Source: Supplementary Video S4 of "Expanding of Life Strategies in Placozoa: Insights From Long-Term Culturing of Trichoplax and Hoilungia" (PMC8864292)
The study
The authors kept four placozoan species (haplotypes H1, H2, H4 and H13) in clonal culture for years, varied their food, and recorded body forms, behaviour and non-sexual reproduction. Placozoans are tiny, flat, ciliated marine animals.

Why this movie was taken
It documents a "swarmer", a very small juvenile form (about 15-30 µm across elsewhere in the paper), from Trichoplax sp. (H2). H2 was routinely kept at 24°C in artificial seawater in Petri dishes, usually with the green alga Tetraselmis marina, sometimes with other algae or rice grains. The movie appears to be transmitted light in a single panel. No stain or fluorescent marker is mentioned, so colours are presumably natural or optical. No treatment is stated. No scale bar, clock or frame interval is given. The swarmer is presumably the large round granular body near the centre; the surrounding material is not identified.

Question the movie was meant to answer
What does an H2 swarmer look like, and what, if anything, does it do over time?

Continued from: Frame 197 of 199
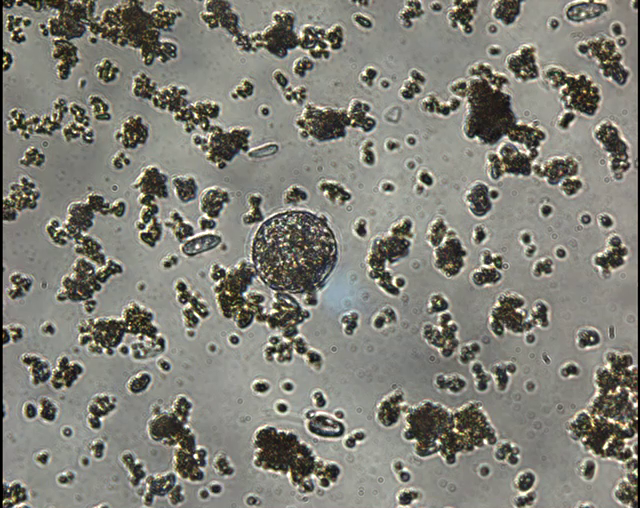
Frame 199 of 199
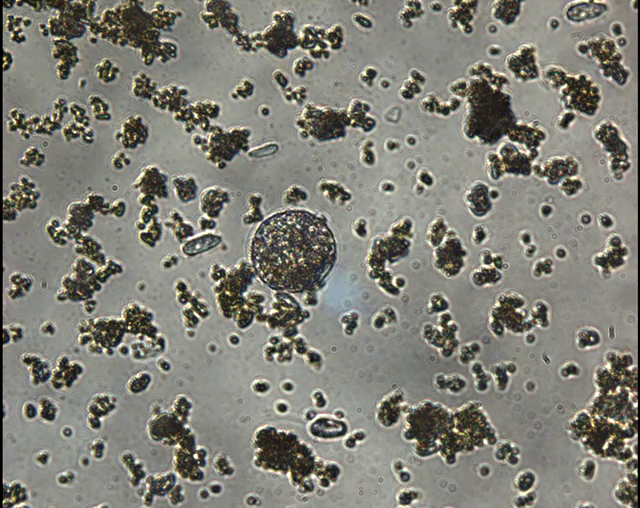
The swarmer ends the movie as it began in form, a round ball with its granules in slow local motion, but it now lies about 30% of its width from where it started. Over these two frame steps it shifts by no more than about 2% of its width while the settled debris stays put. Its travel came in bouts against the drift of loose specks, with short recoils along that drift, so unresolved cilia pushing unevenly remain the likeliest drive. It pivoted by only about 25 degrees in all, mostly during the early bouts, so it has not been spinning. It has not begun to flatten into the adult sheet, to bud or visibly to feed. Since the total time is unknown, slower development cannot be ruled out.

The oval microbe is still steering: it pivots by roughly 15 degrees, mostly in the last step, while moving less than a tenth of its length. Its thread still trails from the rear, so a flagellum towed by a gliding cell remains the best guess. The slender protist rests beside the swarmer, its retreat apparently over for now, and neither visibly responds to the other.

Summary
A swarmer is a compact, non-sexually produced juvenile placozoan. Without muscles or neurons, it presumably moves by beating surface cilia, though neither cilia nor cells are resolved here. From frame 2 to 199 the ball stays round and keeps its size within about 2%. Its granules shift gradually and locally throughout, as churning or slight tilting would produce. It does not spin: it pivots by only about 25 degrees, mostly between frames 20 and 77.

The swarmer ends about 30% of its width from its start. It advances in bouts (for example 47-58 and 158-172) and recoils briefly (58-70 and 172-185). It covers most of the pointed body by 58, exposes a nub again by 77, and hides it from about 135 onward. Late in the movie its trailing edge uncovers two fixed particles. Settled debris does not move, but loose specks drift opposite to the creep at about 2% of the ball's width per frame.

Among other protists, an oval cell glides with a trailing thread (clear at 77), a blurred swimmer passes (about 111-118), and a slender cell arrives around 142 and rests near the swarmer at 199.

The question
The movie answers partly. The presumed H2 swarmer looks like a smooth, densely granular sphere with a thin pale border (frames 2 and 199). It does two things: its granules keep shifting locally, and the whole ball creeps in bouts by about a third of its width, over objects on the dish (compare 2, 58, 77, 135, 172 and 199). Flattening, budding, division and recognisable feeding do not occur. Cilia and cell types cannot be confirmed, and without a clock or scale neither speed nor size can be given. The identity of the ball as a swarmer rests on the source, since nothing in the frames proves it.

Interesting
1. The swarmer creeps against the drift of loose specks yet stays spherical, and its recoils go with that drift. Unevenly balanced cilia holding and pushing against a weak current could produce this. The specks do not slow down with distance from the ball, which suggests a general current more than a flow the swarmer makes, although its own ciliary flow may add to it. I am confident of the directions and unsure of the drive. High-speed imaging with tracer beads, in still water and in controlled flow, would test it, with tubulin staining of fixed swarmers to show the cilia.

2. The pointed body disappears under the advancing side, while fixed particles emerge from the trailing side. The swarmer most likely rides over settled objects; retraction of a protrusion or uptake of the pointed body is less likely but not excluded. Focus stacks and labelled particles would distinguish these, and membrane dye would reveal a protrusion.

3. The oval cell's thread trails it while it glides (frame 77), a fainter thread sometimes lies ahead (52-63), and around 125-128 the cell jerked back toward the trailing one. Two flagella, the posterior one used for gliding as in *Anisonema*-like euglenids, could do this, so the culture may hold protists that graze the same microbes as placozoans. I am moderately sure it is a flagellate and unsure of the competition. Isolation, 18S sequencing and co-culture growth assays would test both.

